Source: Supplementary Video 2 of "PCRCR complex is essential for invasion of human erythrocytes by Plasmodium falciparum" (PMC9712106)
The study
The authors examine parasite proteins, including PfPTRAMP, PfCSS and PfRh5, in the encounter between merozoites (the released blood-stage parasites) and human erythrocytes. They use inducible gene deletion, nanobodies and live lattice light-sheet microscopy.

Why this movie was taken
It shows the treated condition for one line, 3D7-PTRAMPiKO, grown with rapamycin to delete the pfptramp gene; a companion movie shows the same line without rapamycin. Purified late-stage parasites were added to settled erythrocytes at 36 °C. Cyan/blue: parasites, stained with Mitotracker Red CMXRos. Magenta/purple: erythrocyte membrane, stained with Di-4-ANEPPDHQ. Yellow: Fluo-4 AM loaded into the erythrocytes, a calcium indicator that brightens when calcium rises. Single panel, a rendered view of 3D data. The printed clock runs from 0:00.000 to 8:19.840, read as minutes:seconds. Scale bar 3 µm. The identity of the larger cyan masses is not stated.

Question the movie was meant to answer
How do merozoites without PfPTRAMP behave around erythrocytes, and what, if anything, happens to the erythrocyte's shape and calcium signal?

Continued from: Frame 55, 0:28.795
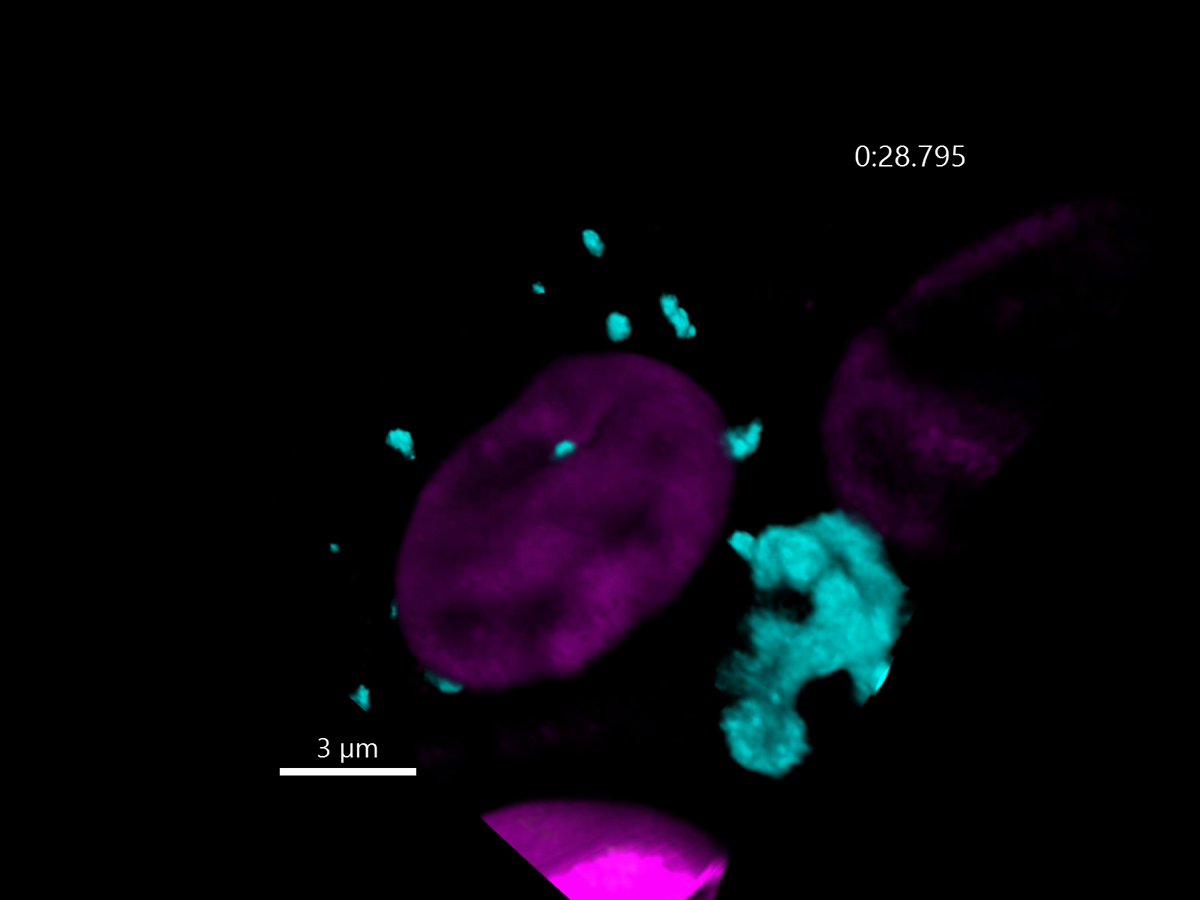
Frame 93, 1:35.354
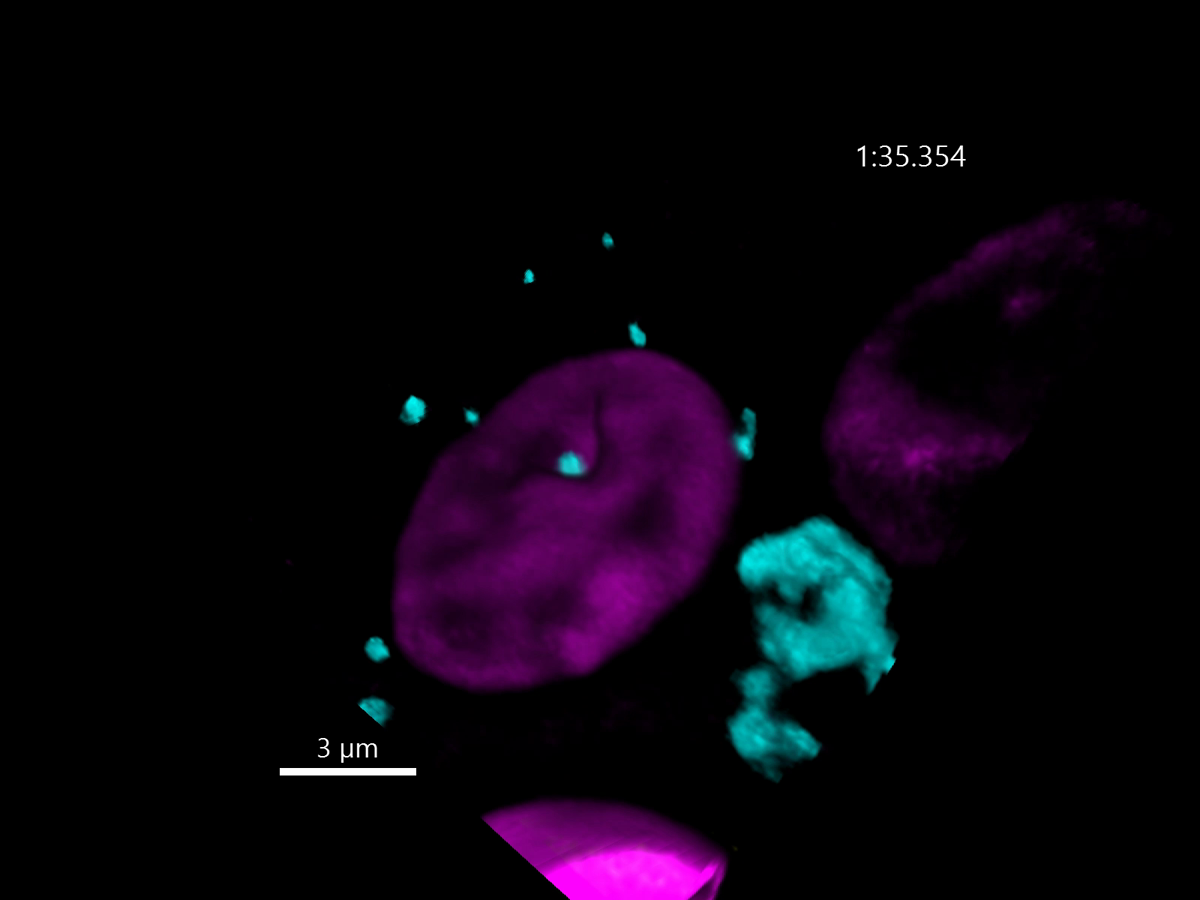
The merozoite stays at the crease for more than a minute, and the erythrocyte holds a small local fold without any visible progress to entry. The wider distortion has relaxed: the outline is again a smooth oval and the shoulder hollow has largely filled out. The crease still runs from the crown to the parasite, and from about 0:44 it hooks beneath it. The body's Mitotracker signal is full at 0:32.825, almost gone one volume later, and pale at 0:44, yet always returns at the same spot. Its earlier shrinkage was thus probably partial hiding or sampling, not entry.

Wild-type merozoites usually begin entering within about 10 s of contact, and in other work the erythrocyte turns spiky some 30-40 s after entry ends (PMC4344246). This long pause, with no visible Fluo-4 rise or spikes, fits attachment and deformation without the PfRh5-associated step, as loss of PfPTRAMP might cause. One cell cannot prove that, and a brief or weak calcium signal could be missed.

Other parasites linger near the rim without lasting dents; the shoulder body stands clear of it at 1:09.952, so firm attachment there is doubtful.

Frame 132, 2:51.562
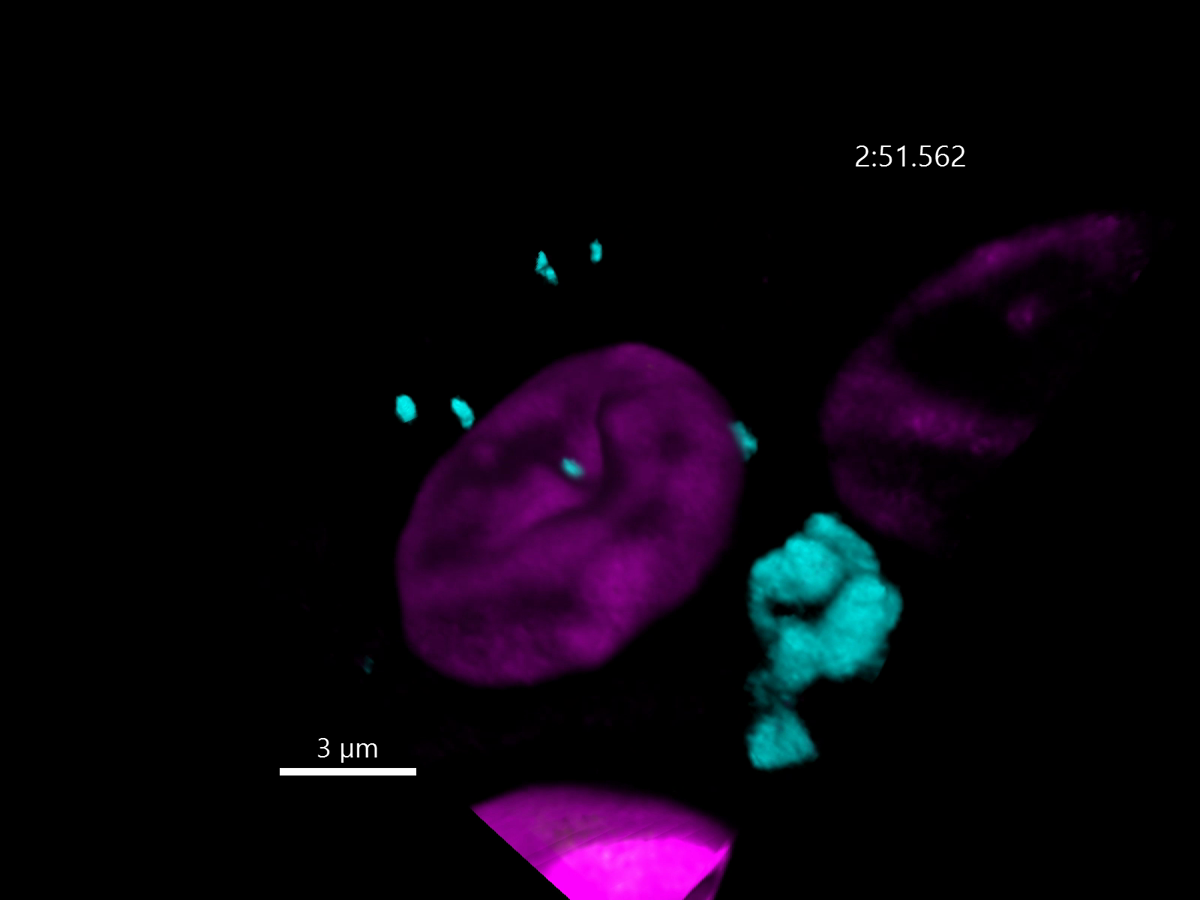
The same merozoite is still held at the fold more than two minutes after first deforming the erythrocyte, without visible entry. The crease keeps its hook at 1:47 and 2:00; from 2:14 it becomes more sinuous, and hollows lower on the cell stand out most at about 2:26-2:40 and even out by 2:51. The merozoite's Mitotracker signal swells and shrinks over the same span, and parasites lying clear of the cell also tend to look large and then small. Much of this apparent refolding is therefore probably shifting depth sampling, although continued pulling by an attached merozoite could contribute near the contact.

A faint Mitotracker-stained body shows beneath the erythrocyte's lower part at about 1:57-2:01 and strongly at 2:32, then vanishes: probably a parasite below the cell at the edge of the sampled depth, though one view cannot exclude one inside.

No Fluo-4 rise or spiky shape appears in this erythrocyte, which fits a stall after deformation. Faint mottling in the bright, cut-off erythrocyte off its lower end from about 2:30 is too weak to call calcium.

Most neighbouring parasites now hold nearly fixed positions, including those clear of the rim, so they have probably settled on the substrate; lingering beside an erythrocyte is not itself evidence of attachment.

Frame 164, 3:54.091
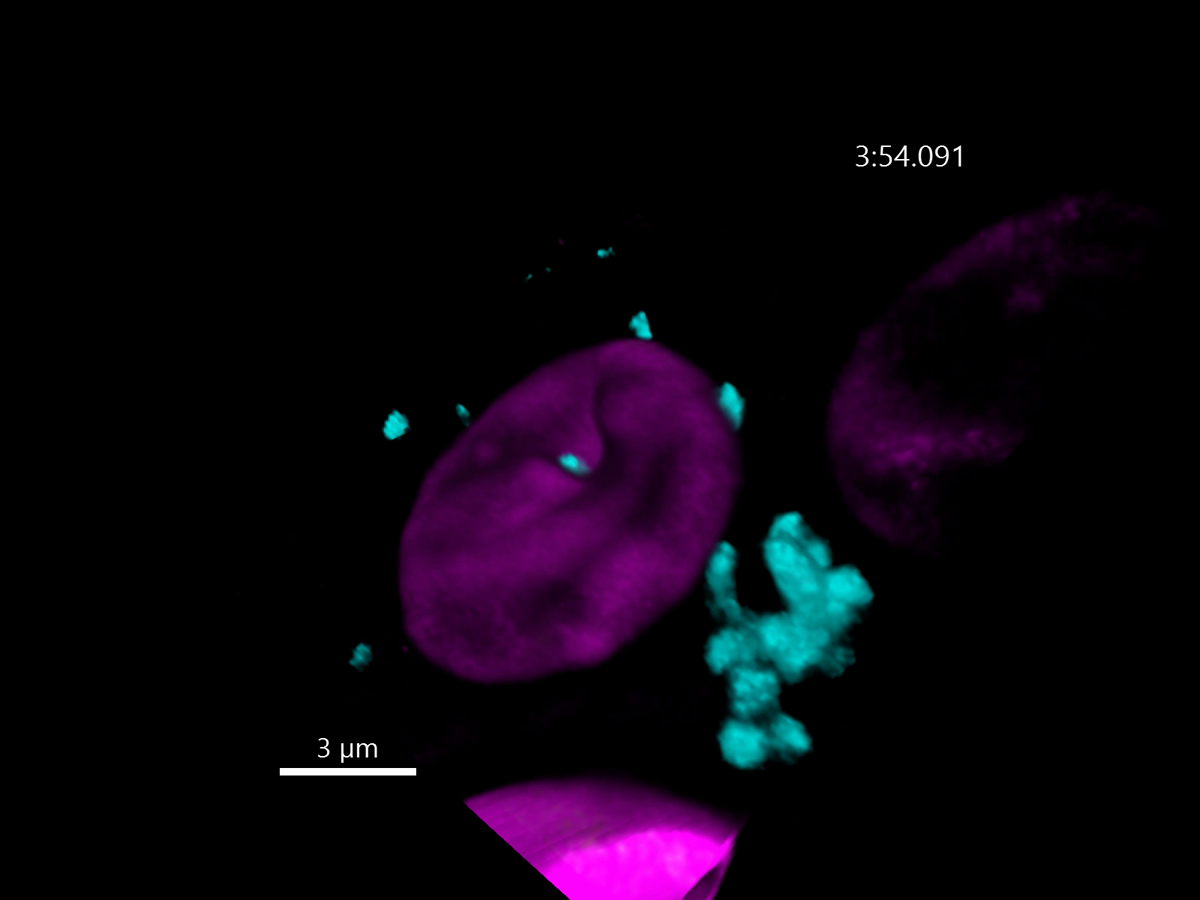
The merozoite remains held at the erythrocyte's fold, about three and a half minutes after the first deformation, with no visible entry. The crease still hooks beneath it, while the furrows below soften by 3:54 and the outline stays oval. This looks more like a lasting local buckle than renewed strong deformation, though continued adhesion probably helps keep it in place. Still no Fluo-4 rise or spiky shape appears, which fits a block after deformation but before the PfRh5-associated calcium step.

The merozoite's signal nearly disappears in one volume at 3:48 and is back by 3:50, too quickly for entry. Neighbouring parasites also enlarge at 3:01 and dwindle at 3:22, so depth sampling explains much of this flicker. The stained body beneath the erythrocyte's lower part reappears at 2:59-3:09 and faintly at 3:29-3:40, when those neighbours look large, again as a parasite under the cell would.

The larger mass opens from a looped form into a branched one between 3:44 and 3:54, with one arm reaching the erythrocyte's edge but not denting it. Its lobes could be loosening schizont material or a pliable mitochondria-bearing cell; no merozoite release is seen.

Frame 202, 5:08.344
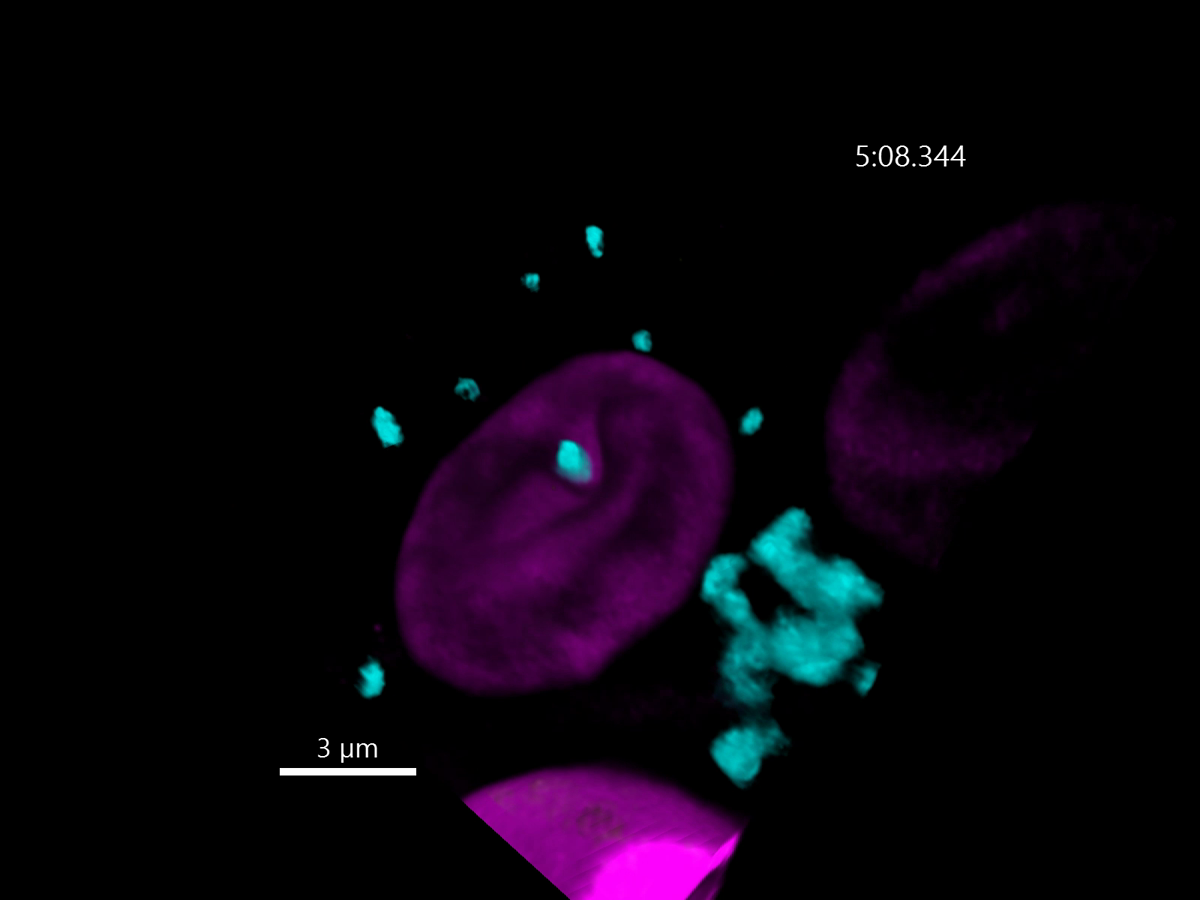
The merozoite remains stalled on the erythrocyte, more than four and a half minutes after first deforming it. The fold around it persists, its hook softening into a longer furrow by 5:08 while the outline stays oval. The body looks veiled inside a small membrane pocket at 4:56, but is bright and fully visible again by 5:08, so this was not entry; membrane overlap or uneven volume sampling could explain it. The erythrocyte shows neither a Fluo-4 rise nor spikes, which still fits adhesion and deformation without the PfRh5-associated step.

Faint Mitotracker stain beneath the erythrocyte's lower part at 4:05, weaker at 4:42, appears when the neighbouring parasites also look larger. It is therefore probably a parasite below the cell at the edge of the sampled depth, not an internalised one. The shoulder parasite ends clear of the rim, with no lasting dent.

The larger mass closes its loop again by 4:05, so its earlier opening was not steady loosening. Its lower lobe thins away from the rest by 5:08, but no merozoite release is evident.

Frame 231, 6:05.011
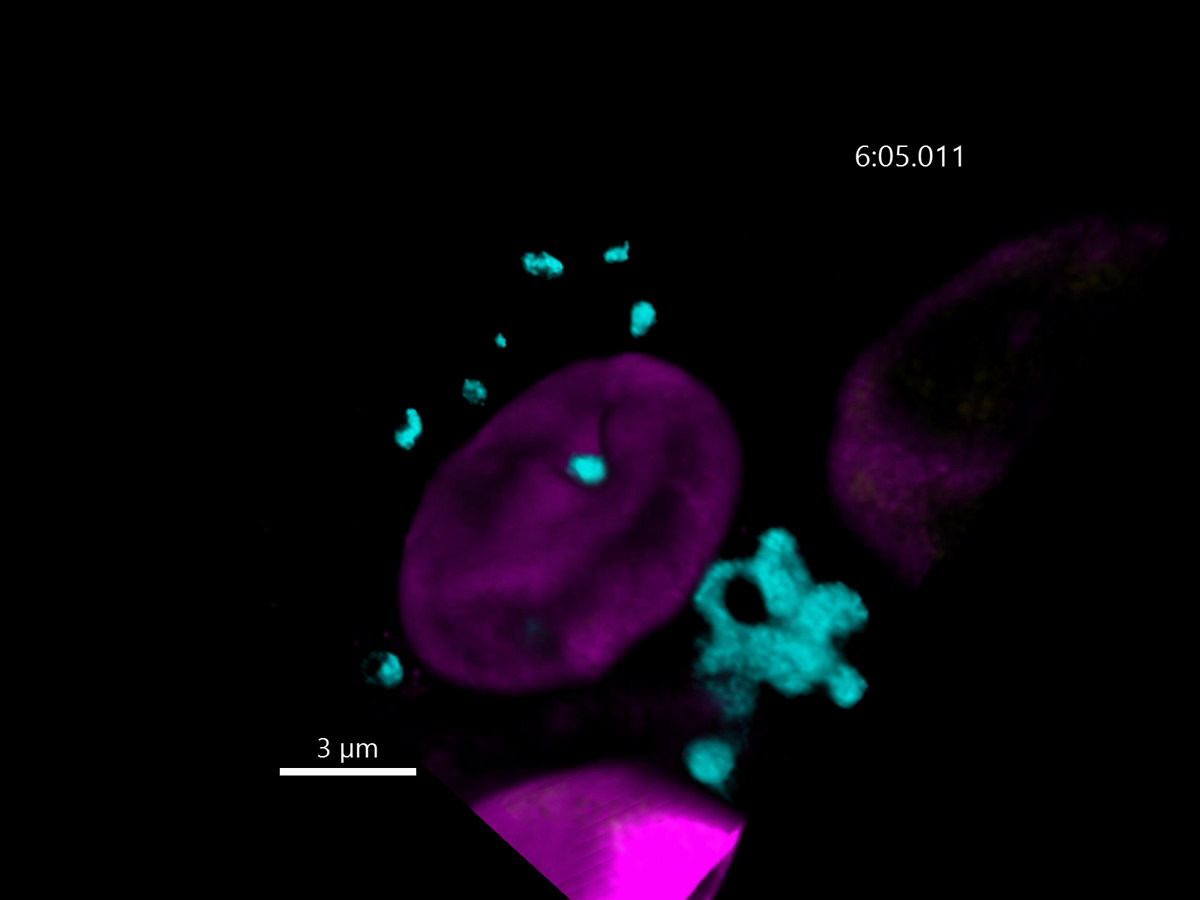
While the stalled merozoite stays held on the main erythrocyte, calcium appears to start rising in a different cell. In the dim, partly imaged erythrocyte beyond the larger mass, Fluo-4 emerges as faint speckles from about 5:35, stays above its earlier level from about 5:45-5:53, and spreads through the visible part of the cell by 6:05, while its membrane stain stays steady. No parasite is visibly attached to it and it keeps its shape, though small bodies pass through the gap beside it at 5:12-5:24 and much of the cell lies outside the volume.

The main erythrocyte shows no such rise and no spikes. Its merozoite, about five and three quarter minutes after first deforming it, stays at the same spot beside a narrow crease; the furrows below look flatter by 6:05. This still fits a block before the PfRh5-associated step.

A parasite at the shoulder overlaps the rim at 5:27 and 5:55, is gone or clear of it between and at 5:59, returns at 6:03 and is missing again at 6:05, without denting the membrane: probably one settled parasite slipping in and out of the sampled depth. The faint stain beneath the lower part recurs through most of this minute, mostly while neighbours look large, as a parasite below the cell would.

The larger mass keeps its loop and knobs; its lower lobe rounds up but remains faintly bridged.

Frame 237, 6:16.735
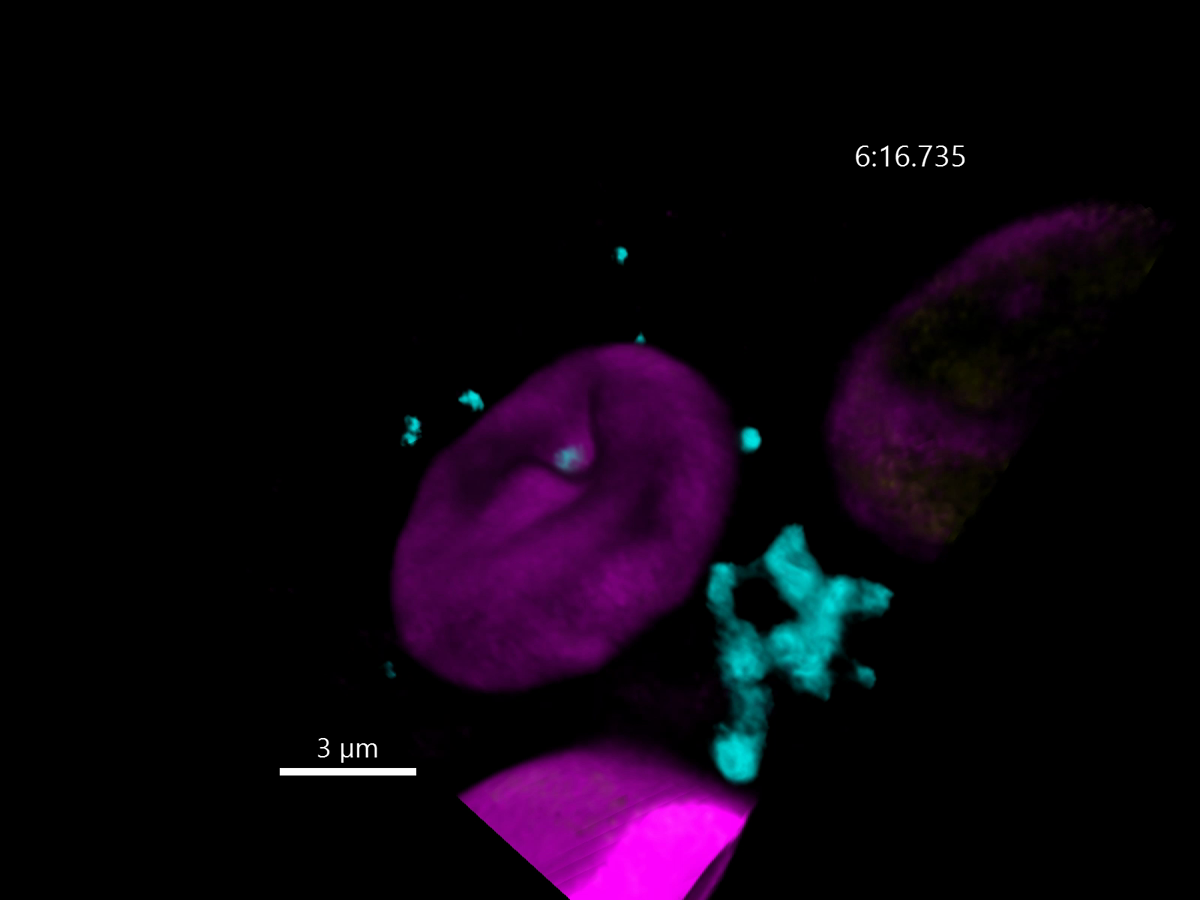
Calcium climbs further in the dim erythrocyte beyond the larger mass. Within about ten seconds its Fluo-4 brightens several-fold and by 6:16 fills most of the visible part of the cell. Its membrane stain does not brighten to match, and neither the main erythrocyte nor the bright one at its lower end brightens, so a general display change does not explain it. The rise is cell-wide, not a point at a contact, and no parasite is visibly attached or entering. It is probably a leak, light damage or the effect of a parasite outside the volume; which is a guess.

The merozoite on the main erythrocyte stays held at the crease, which hooks beneath it from 6:07 to 6:16. Its Mitotracker signal changes from upright to rounded to oblique and is dim and veiled by 6:16, as rocking or a covering fold might produce; free neighbours also shrink then, so depth sampling contributes. Similar veiling reversed before, so this is not evidence of entry. Without a Fluo-4 rise or spikes in this erythrocyte, the stall still fits failure before the PfRh5-associated step.

A thicker bridge rejoins the larger mass to its lower lobe, arguing against separation. Its branched loop could be the mitochondrion of an unruptured schizont, but that is a guess.

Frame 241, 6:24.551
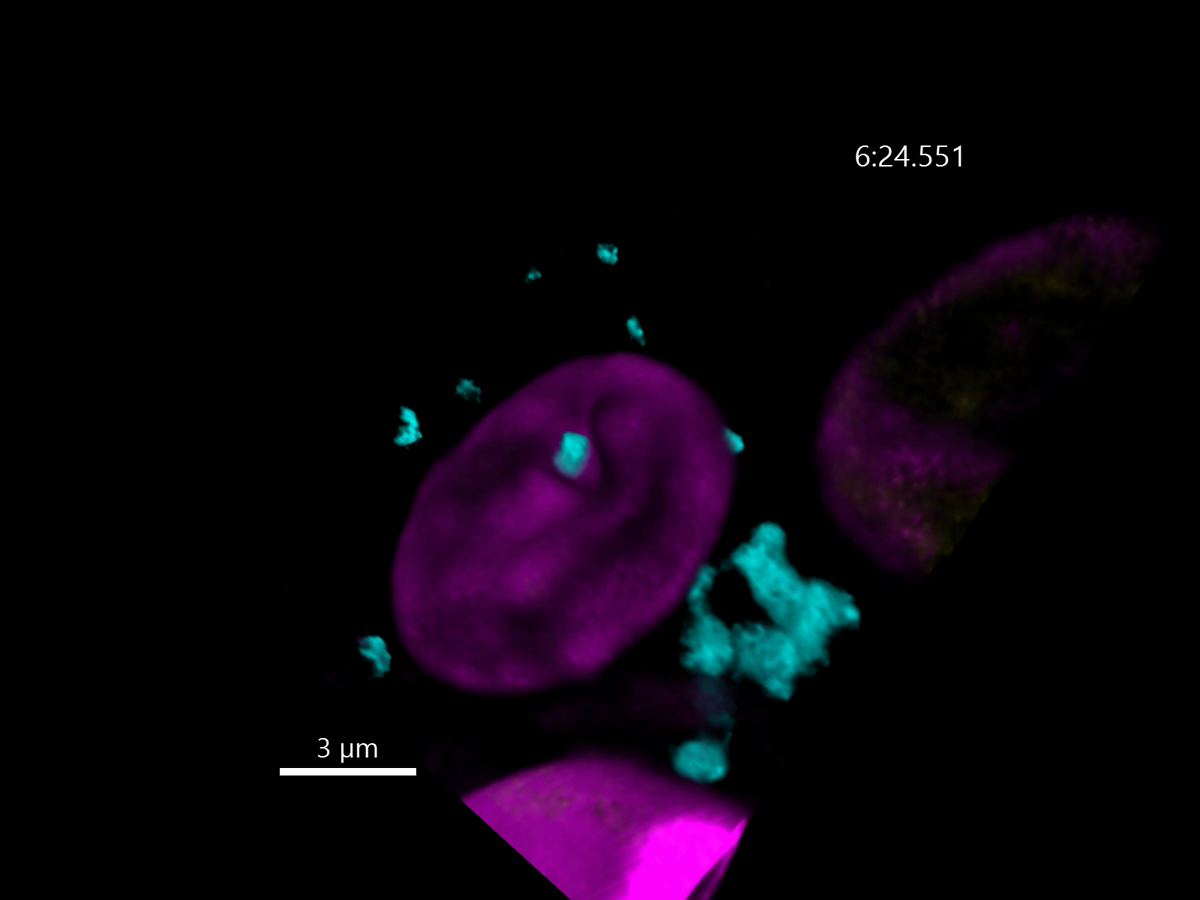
The merozoite is still on the outside of the erythrocyte, held at the hooked crease. The veiling at 6:16 clears within two seconds: by 6:18 the parasite's Mitotracker signal is bright again, and by 6:24 it is full and elongated beside the crease. It was therefore covered or poorly sampled for a moment, not internalised. The ridge and furrow below it look sharp until about 6:22, then soften into broad undulations by 6:24. Free parasites nearby go from very small at 6:18 to larger at 6:24, so changing sampling could produce this as readily as weak, intermittent pulling. Fluo-4 does not rise in this erythrocyte and no spikes form, so the stall before the PfRh5-associated step still holds.

The dim erythrocyte beyond the larger mass keeps its raised, cell-wide Fluo-4 through these seconds, and it too stays smooth.

The shoulder parasite meets the rim at 6:18, is absent at 6:20, and returns by 6:24, again probably one parasite slipping in and out of view.

The larger mass's bridge to its lower lobe thins again to a faint link, another reversible change that shows no release.

